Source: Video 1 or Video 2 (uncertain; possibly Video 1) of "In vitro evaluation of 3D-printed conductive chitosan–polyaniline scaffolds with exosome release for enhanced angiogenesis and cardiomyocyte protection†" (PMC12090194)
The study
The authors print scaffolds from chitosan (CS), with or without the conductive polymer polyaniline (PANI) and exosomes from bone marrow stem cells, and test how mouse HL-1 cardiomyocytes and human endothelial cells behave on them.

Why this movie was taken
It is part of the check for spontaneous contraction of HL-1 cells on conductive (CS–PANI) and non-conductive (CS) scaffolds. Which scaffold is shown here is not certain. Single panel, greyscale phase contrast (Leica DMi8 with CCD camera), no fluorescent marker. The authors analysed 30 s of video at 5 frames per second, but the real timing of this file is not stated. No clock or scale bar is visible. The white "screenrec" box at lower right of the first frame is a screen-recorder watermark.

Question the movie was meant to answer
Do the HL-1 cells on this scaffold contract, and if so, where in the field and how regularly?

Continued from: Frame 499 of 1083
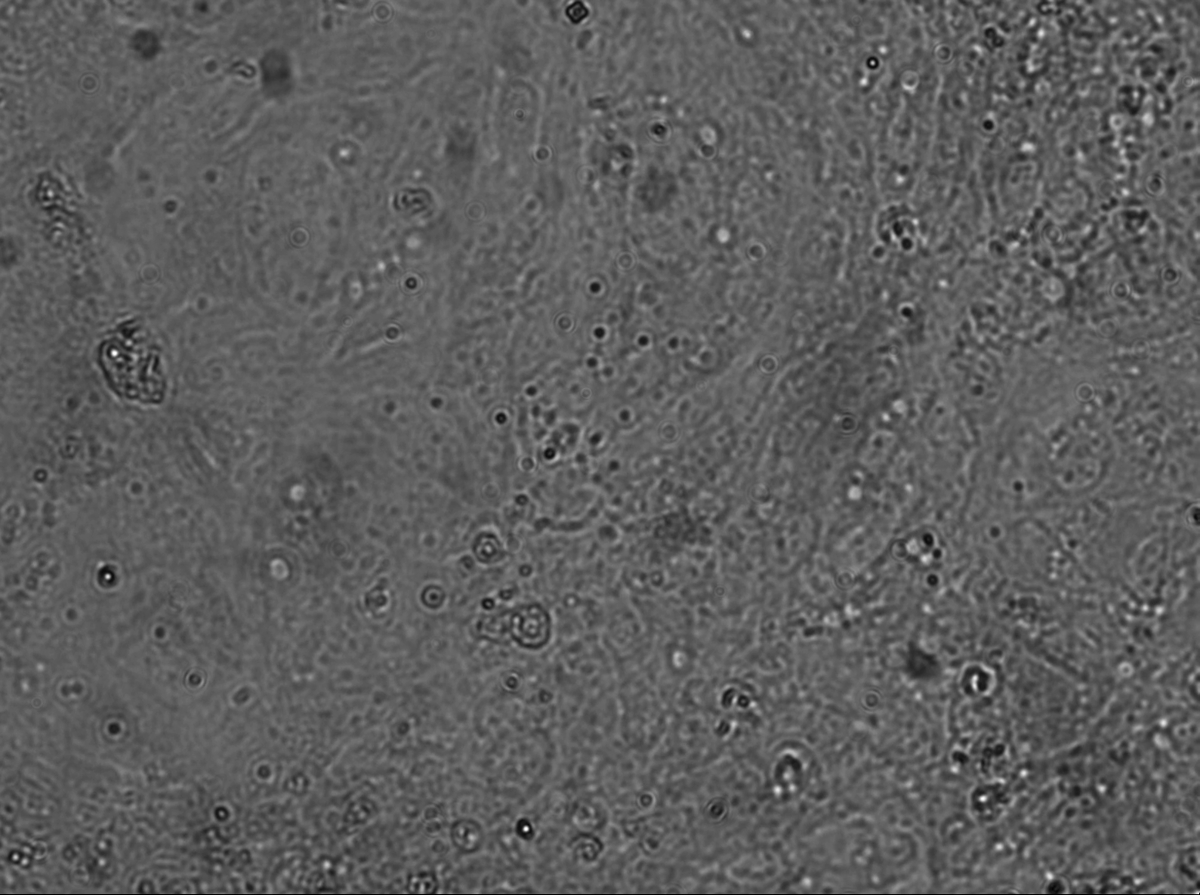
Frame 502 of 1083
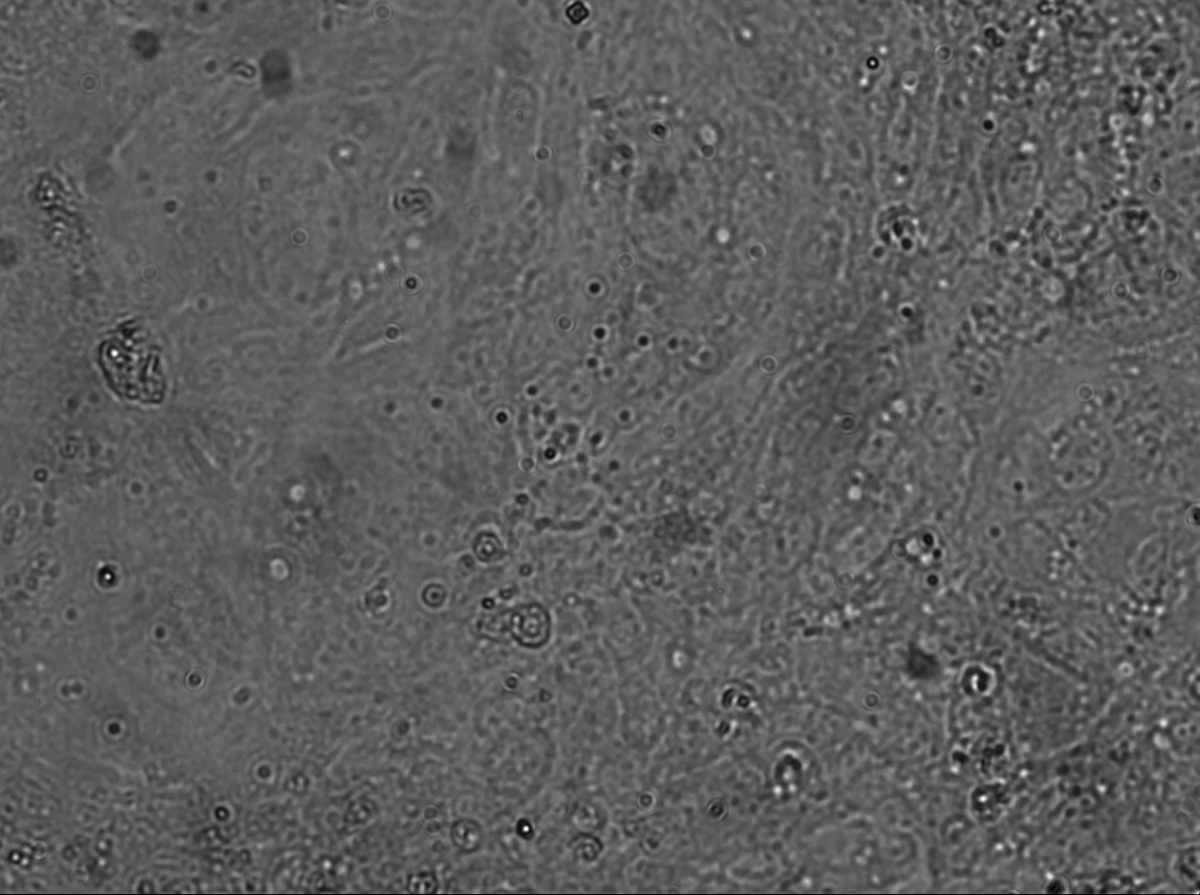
The central group is just beginning to contract as this interval ends, though no full shortening has developed. The large ringed body and the dark textured patch hold their resting positions at frame 499; by 501 the large body has shifted slightly upward and a smaller ringed neighbour to its left has moved further, up and rightward, the direction of every earlier pull. Granules at upper left and tissue near the middle of the upper edge move by a similar small amount, toward the centre, while the left third stays still. The shift is tiny but well above the jitter of the resting tissue.

The quiet phase since the recoil seen by 470 has lasted about 30 frames. A contraction starting now, about 38 frames after the last, is on time for the established rhythm. Depolarisation and calcium release must come before any movement, so this first shift probably marks myosin engaging and taking up slack in the tissue.

That separate parts of the middle band stir almost together suggests excitation crosses it quickly, or that the tissue passes the pull on at once.

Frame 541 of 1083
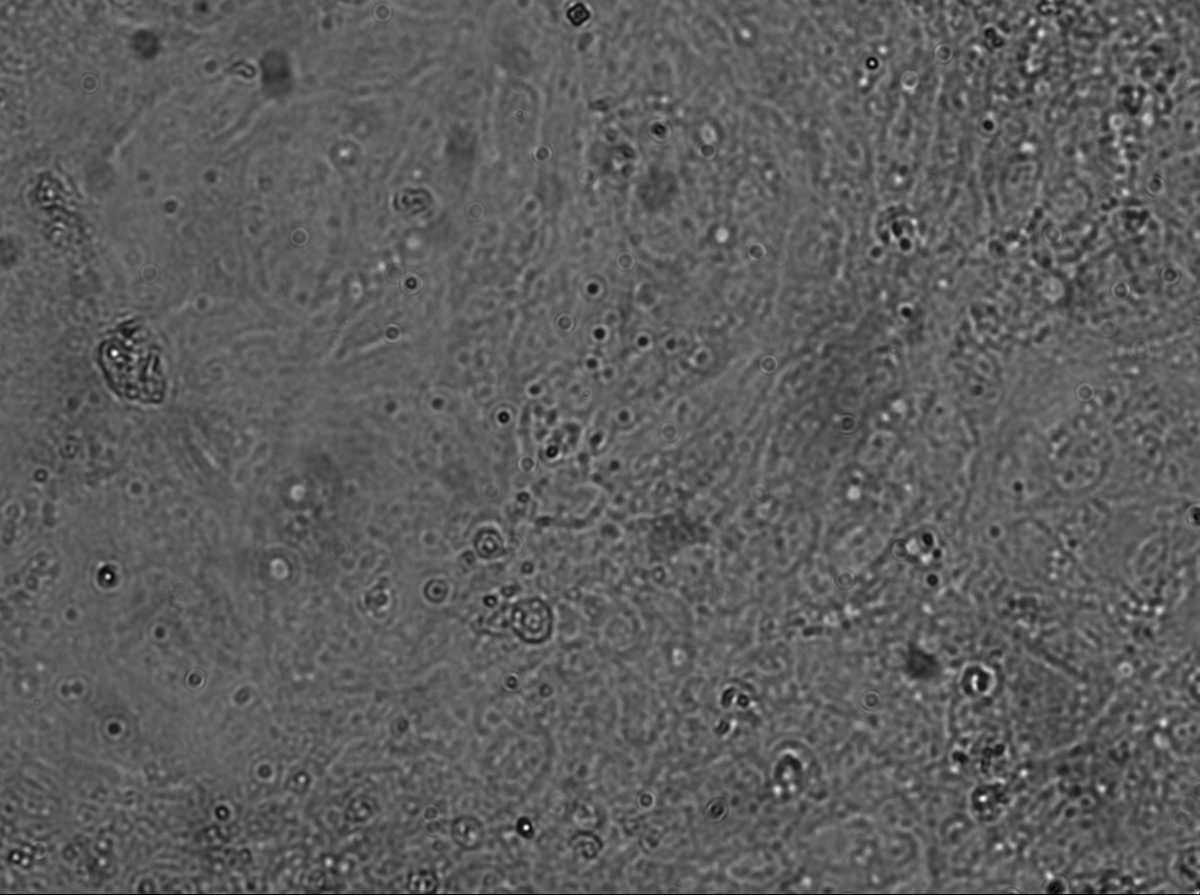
The central group completes one beat and starts another in this interval. The contraction just beginning at 501 pulls the ringed bodies fully up and rightward by 503; they are mostly back by 505–507 and at rest from 509 through 539. By 541 they are pulled up and slightly rightward again. The dark textured patch becomes distorted as tissue on opposite sides moves toward it, so the tissue between is shortening as in the first beat. Relaxation of this second beat has not yet been shown.

The two contractions are about 38 frames apart, as is the earlier one at 465 from that at 503, so the rhythm holds without a skipped beat.

This timing and repeated direction fit steady pacemaker drive acting through the same adhesions. The pull extends to tissue toward the lower and upper edges, but the left third and far right show no clear shortening, leaving them either unexcited or too weakly contractile to reveal excitation.

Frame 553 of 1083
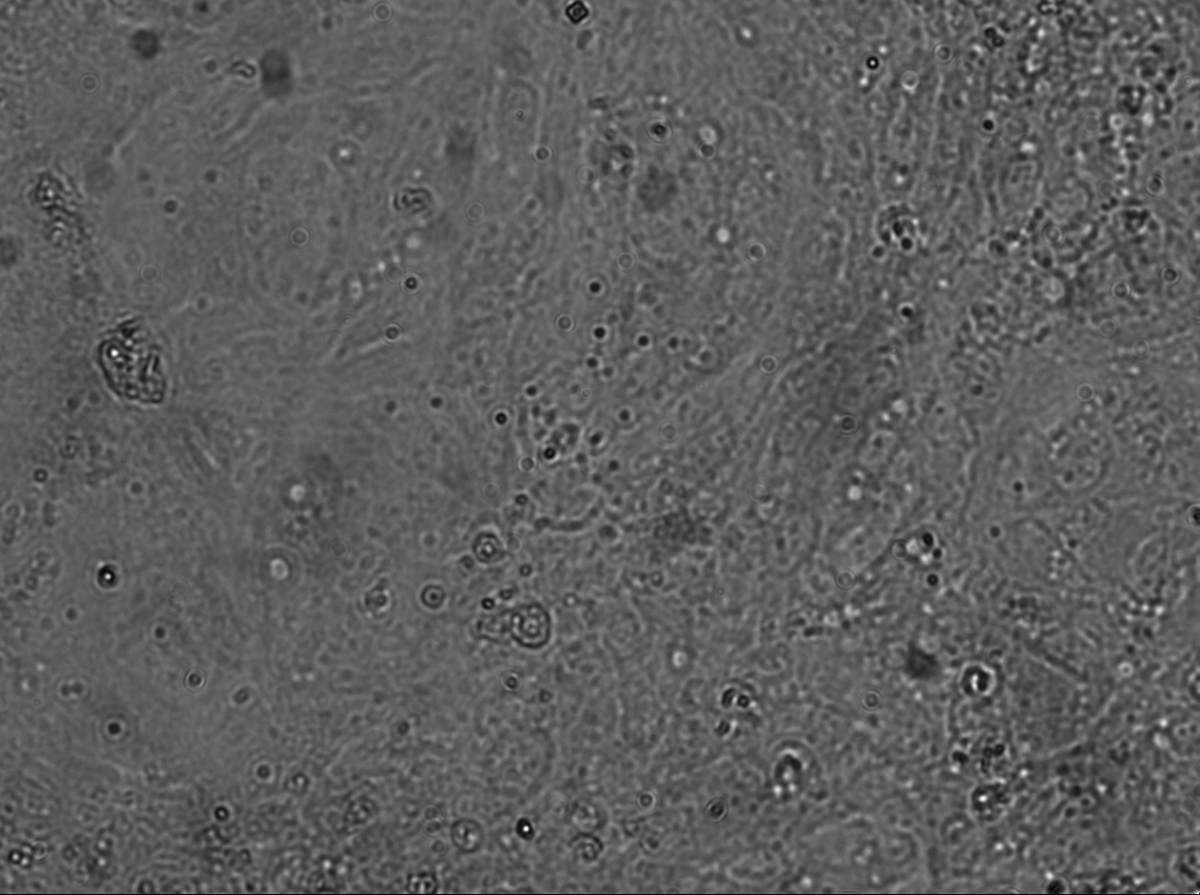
The central group relaxes from the beat caught at frame 541, completing another contraction–relaxation cycle. The large ringed body and its smaller neighbours stay pulled in through 543, slide back down and slightly leftward mostly by 545, and are settled from 547 to 553. The dark textured patch recoils slightly the other way and sharpens, while granules farther above move back away from the ringed bodies. The tissue between them is therefore lengthening again, rather than the whole region drifting.

The similar position at 541 and 543 probably brackets the peak rather than showing a sustained hold, because the upper-left granules keep moving downward between these frames while the ringed body is turning. Force is therefore redistributed within the group as it passes from shortening to relaxation. The quick recoil is probably driven by elastic tension in the cytoskeleton, neighbouring cells and substrate once calcium falls. With rest at 539 and again by 547, this beat lasted about 8 frames.

Tissue toward the lower and upper edges recoils with the group; the left third and far right remain still. If the 38–39-frame rhythm holds, the next pull should come near frame 579.

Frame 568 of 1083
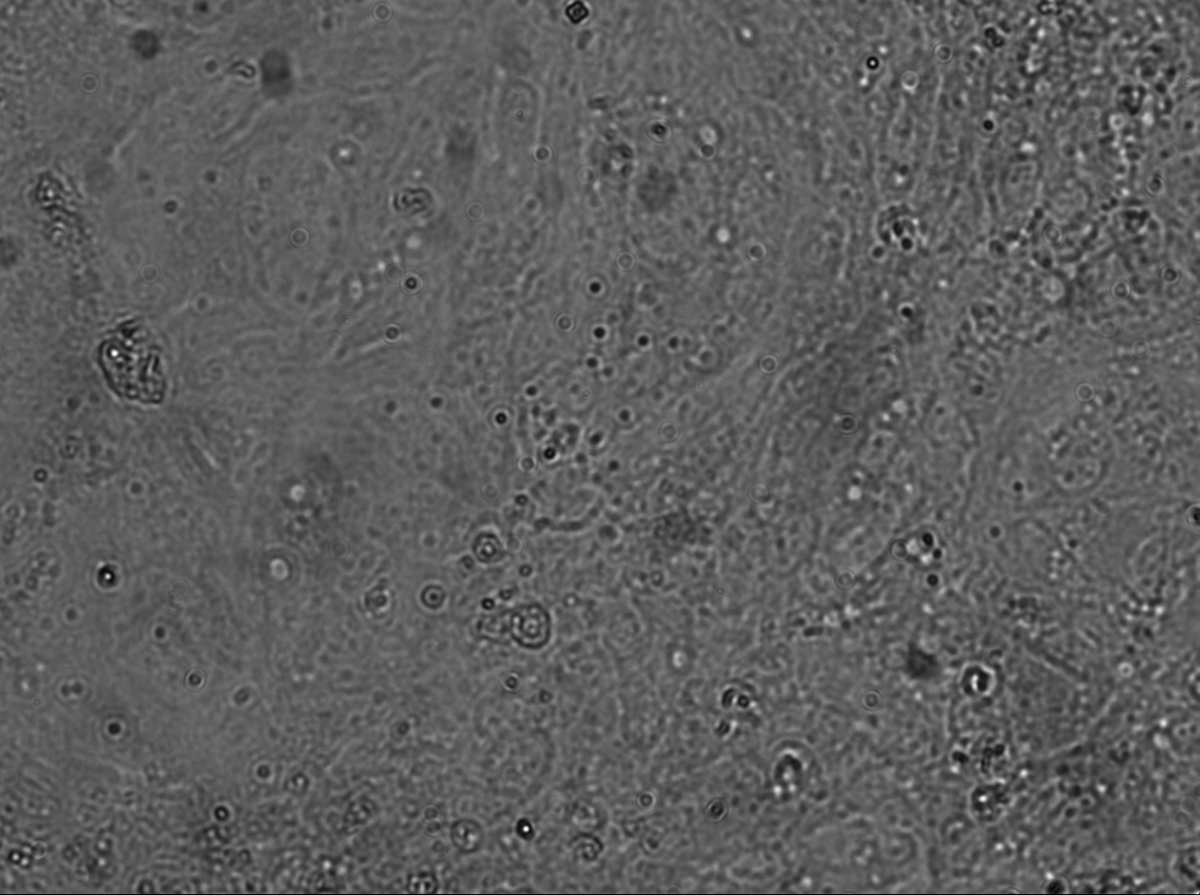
The central group stays relaxed from frame 553 to 568, extending the quiet phase after its last recoil to about 21 frames. The large ringed body, its smaller neighbours and the dark textured patch hold their resting positions, with no slow creep that would suggest residual tension or incomplete relaxation.

No extra beat appears around 560, midway between the pull at 541 and the one expected near 579. Sampling here is close enough that a beat like the last would probably have been caught, which argues against a rhythm twice as fast in this cycle.

The more crowded cells to the right of and below the group also stay still, so no delayed contraction follows the central beat there. Slow spread of excitation into that region therefore gains no support, though excitation without visible shortening remains possible. Calcium stores are probably ready and the pacing cells drifting toward threshold, but neither process is visible here.

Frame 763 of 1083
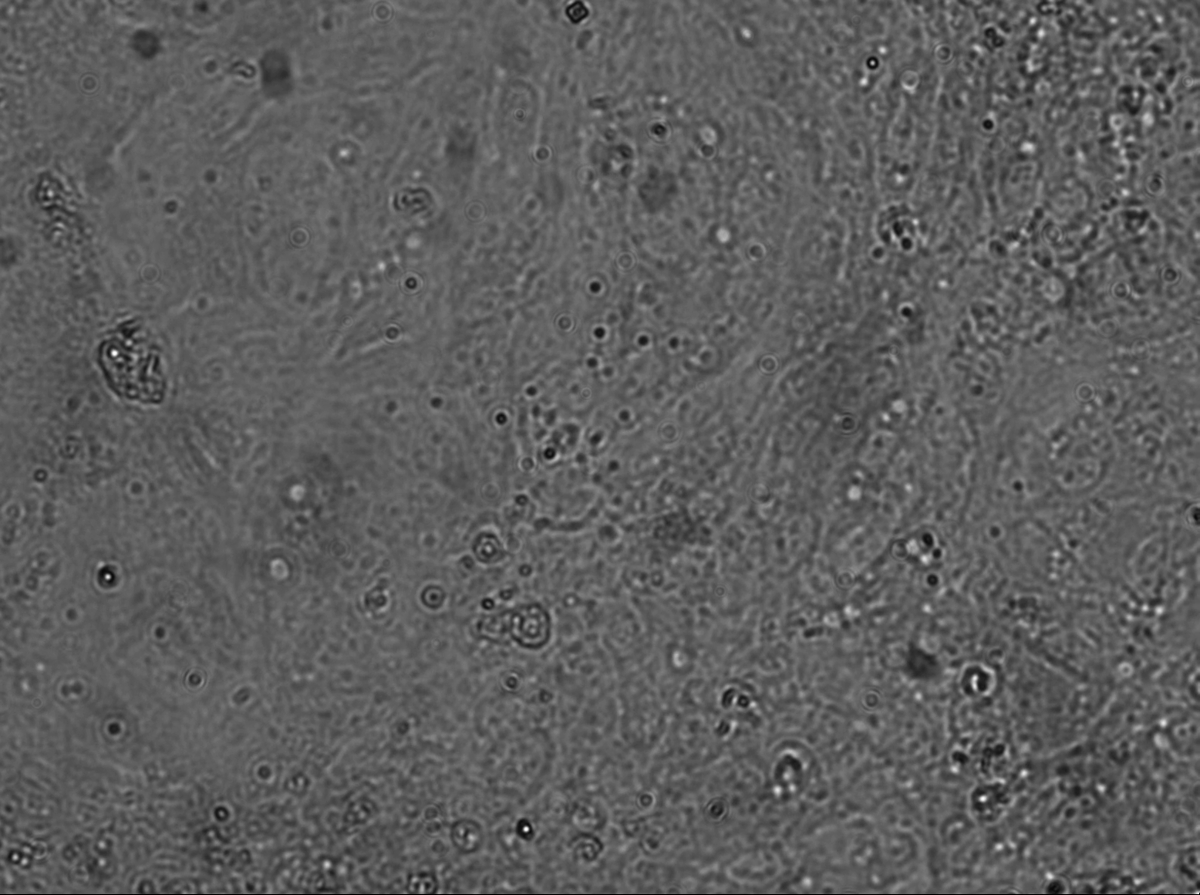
The central group is still beating, with no visible fatigue, contracture or loss of attachment after twenty beats. Its ringed bodies rest at frame 763 where they did at 568, so relaxation still returns the tissue to the same length.

Five beats fall in this interval, peaking near frames 581, 619, 657, 695 and 731, about 36 to 40 frames apart. In the last, the group is at rest at 729, contracted at 731–733 and back by 739, then quiet through 763. During the pull the ringed bodies move up and rightward, granules at upper left move mainly rightward, and tissue above and right of the dark textured patch moves down and leftward. Displacement falls off with distance, reaching the lower and upper edges in the middle of the sheet but fading out in the left third and far right. This convergence suggests one shortening centre straining a broad ring of neighbours, although some of those neighbours may also be shortening.

The pull is as large as in the first beats, so calcium release and removal probably keep pace with steady pacemaker drive. Another pull would be expected near 770.

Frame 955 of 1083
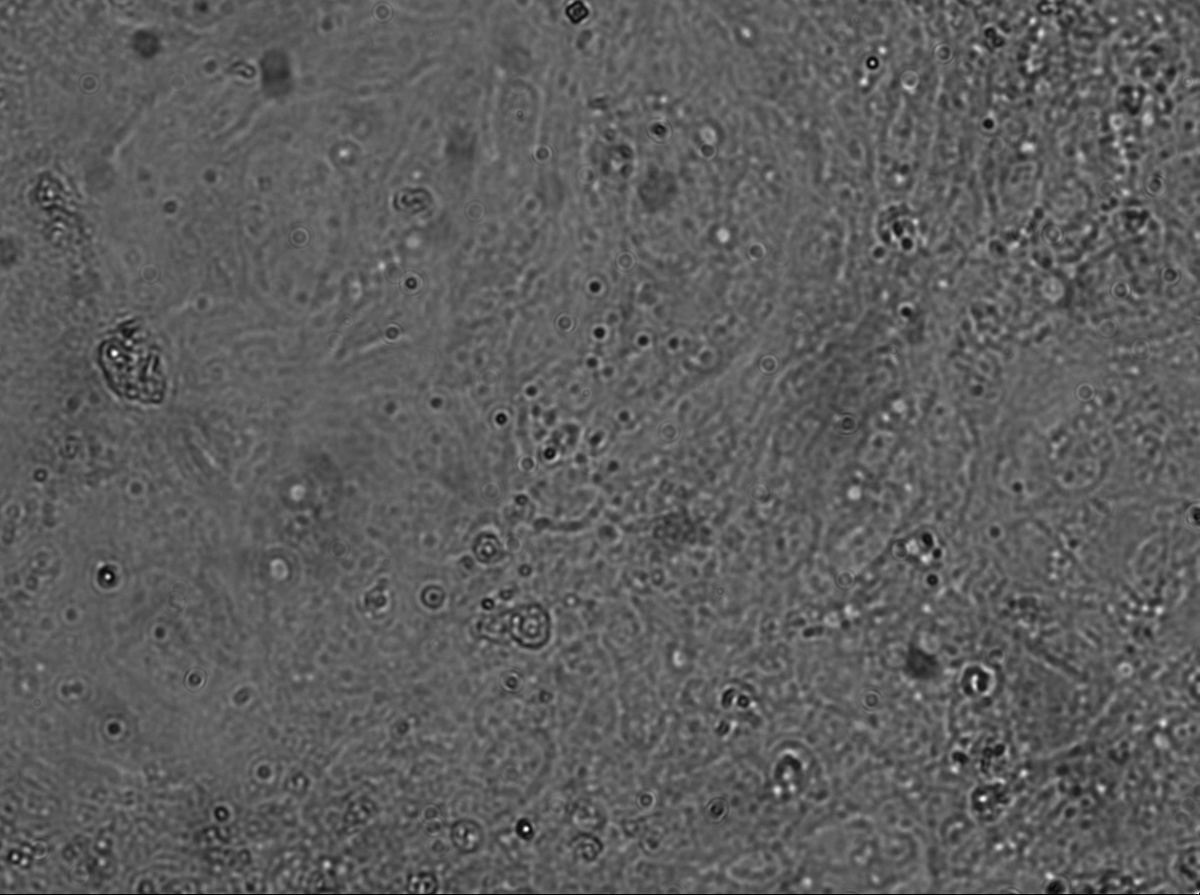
The central group goes on beating through this interval without a break. The ringed bodies are pulled up and rightward near frames 773, 811, 847, 885 and 923 and return to rest each time, the last by about 927, staying there to 955. At 923 the smaller ringed neighbours move with the large body, the upper-left granules move rightward and the dark textured patch loses definition, the same pattern as before.

The whole cycle is so brief that shortening and recoil fit inside about 8 frames, leaving the tissue still for most of the interval. The intervals are again about 36 to 40 frames, so the pacing cells reach threshold on time, excitation enters the group each time, and enough calcium is probably released to engage myosin.

The tissue rests at frame 955 where it did at 763, so there is no contracture and no visible detachment. Cells in the left third and far right still do not contract visibly, and no other group beats on a rhythm of its own.

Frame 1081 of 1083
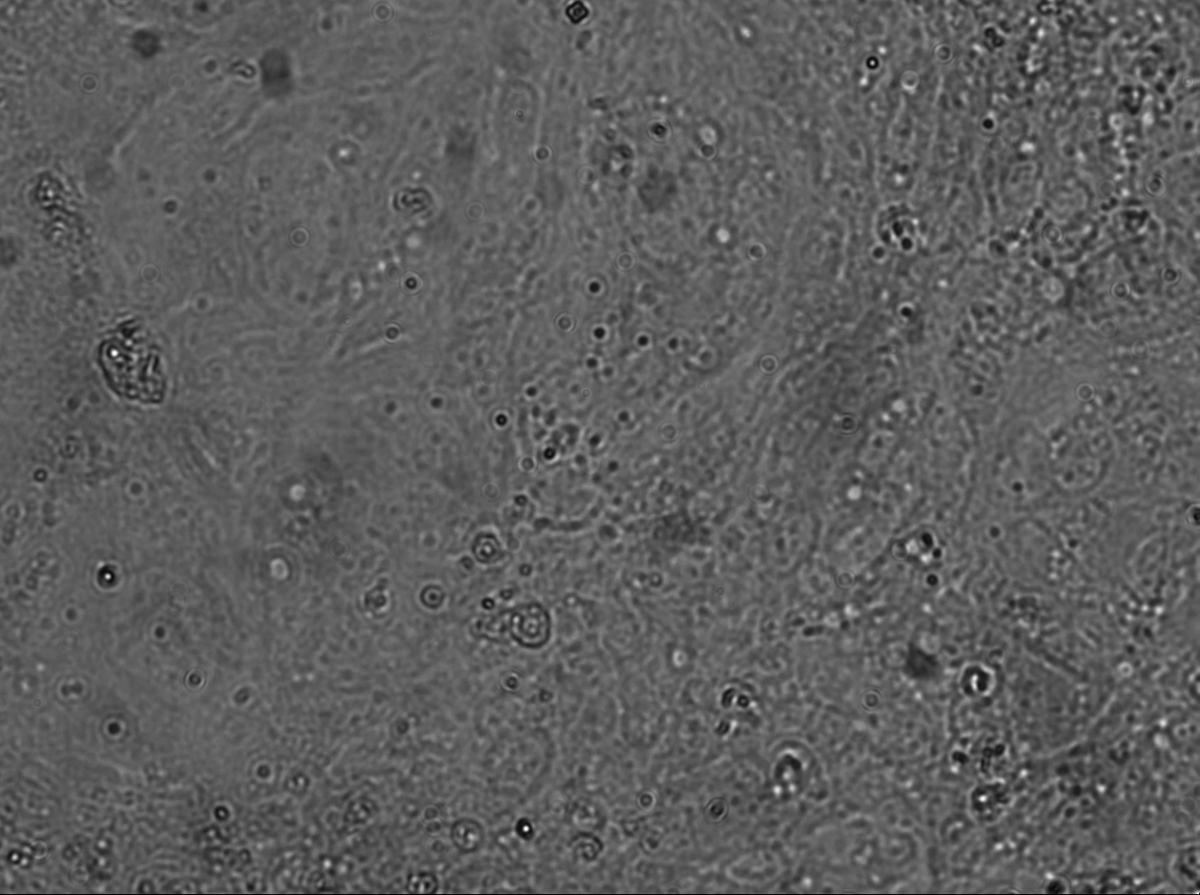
The central group beats four more times near the end, peaking near frames 963, 1003, 1039 and 1075. The ringed bodies are pulled up and rightward each time and are almost back by 1081. The dark textured patch deforms with the pulls, so the same tissue is shortening as at the start.

The intervals are about 34 to 40 frames, close to the rhythm kept since the first beats. Between the last two contractions, at about 1051 and 1057–1061, the ringed bodies and granules shift slightly downward, but unattached-looking bodies far away in the left third and at the right shift by the same amount in the same direction. The whole field is therefore being jolted, and these small movements are not extra contractions.

The displacement in the late beats is as large as in the early ones and the ringed bodies rest in almost the same place, so neither contractile force nor attachment has visibly declined.

These cells contract together, repeatedly and regularly, pulling a broad band of the sheet inward but without visible recruitment of the left third or far right. Whether polyaniline contributes cannot be judged here.

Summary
A group of HL-1 cells in the middle of the sheet contracts and relaxes 29 times, regularly, throughout the movie. From other work, depolarisation probably opens L-type calcium channels, ryanodine receptors release stored calcium, and actomyosin shortens the cells until calcium is cleared. Only the movement is visible here.

The first beat starts near frame 7. Ringed bodies below and left of centre move up and rightward by roughly a seventh of the large body's diameter, tissue above and to the right moves down and leftward, and most recoil is over by about frame 13. Beats follow every 38.1 frames on average (standard deviation about 1.7, range 34–41), each lasting about 8 frames, with none skipped. Part of the scatter comes from repeated frames in the screen recording and from following every second frame, so the true rhythm is at least this steady.

Each beat moves about 40% of the field detectably. Displacement points inward and fades outward: it reaches the middle of the lower and upper edges, but the left third and far right are nearly still. Resting positions of the ringed bodies hold almost exactly from frame 40 to the end, and late beats are as large as early ones, giving no sign of contracture, fatigue or detachment.

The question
Yes, cells on this scaffold contract, and regularly. Where: one mechanically linked region centred in the middle of the field, with most of it starting to move within about a frame. No second group with its own rhythm was found. Frames 5–13, 345–355, 539–547 and 729–739 show whole cycles.

The rate in minutes is not stated. A 38-frame interval would be about 8 beats per minute at 5 frames per second, or about 47 at 30. The second is more likely: the tissue position changes at nearly every sampled frame within a beat, a beat would then last about a quarter of a second, and 1083 frames would run 36 s. HL-1 clones elsewhere fired at 1–1.5 Hz (PMC3938655), nearer the faster figure. This is an inference.

The study's other transmitted-light movie (s004) shows no comparable beat when followed the same way. That suggests the two recordings contrast a beating with a non-beating preparation, but nothing here says which scaffold either is, and one field of each cannot test polyaniline's effect.

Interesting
1. The beat stops short of the left third and far right in an apparently near-continuous sheet. Those cells may be uncoupled, unexcited, or excited but weakly contractile; HL-1 cultures are known to mix contractile and non-contractile cells (PMC3938655). I am sure of the limited extent, not the cause. Calcium or voltage imaging across the sheet, with connexin 43 and sarcomere staining, would separate these.

2. Opposite sides converge, and displacement fades with distance. This suggests a central shortening group pulling partly passive neighbours, although cells within the band may also shorten. Moderately confident. Traction force microscopy would locate the source, and blebbistatin should abolish movement while sparing calcium transients.

3. The pacing cells may not be the cells that shorten. In other HL-1 cultures, contracting clusters lacked HCN channel protein but often lay near large HCN4-expressing clusters (PMC4490601). Nothing in this movie reports pacing, so confidence is low; voltage imaging followed by HCN4 staining of the same field would test it. The small ripples near frames 1051–1061 are not evidence either way, because the whole field shifts together.

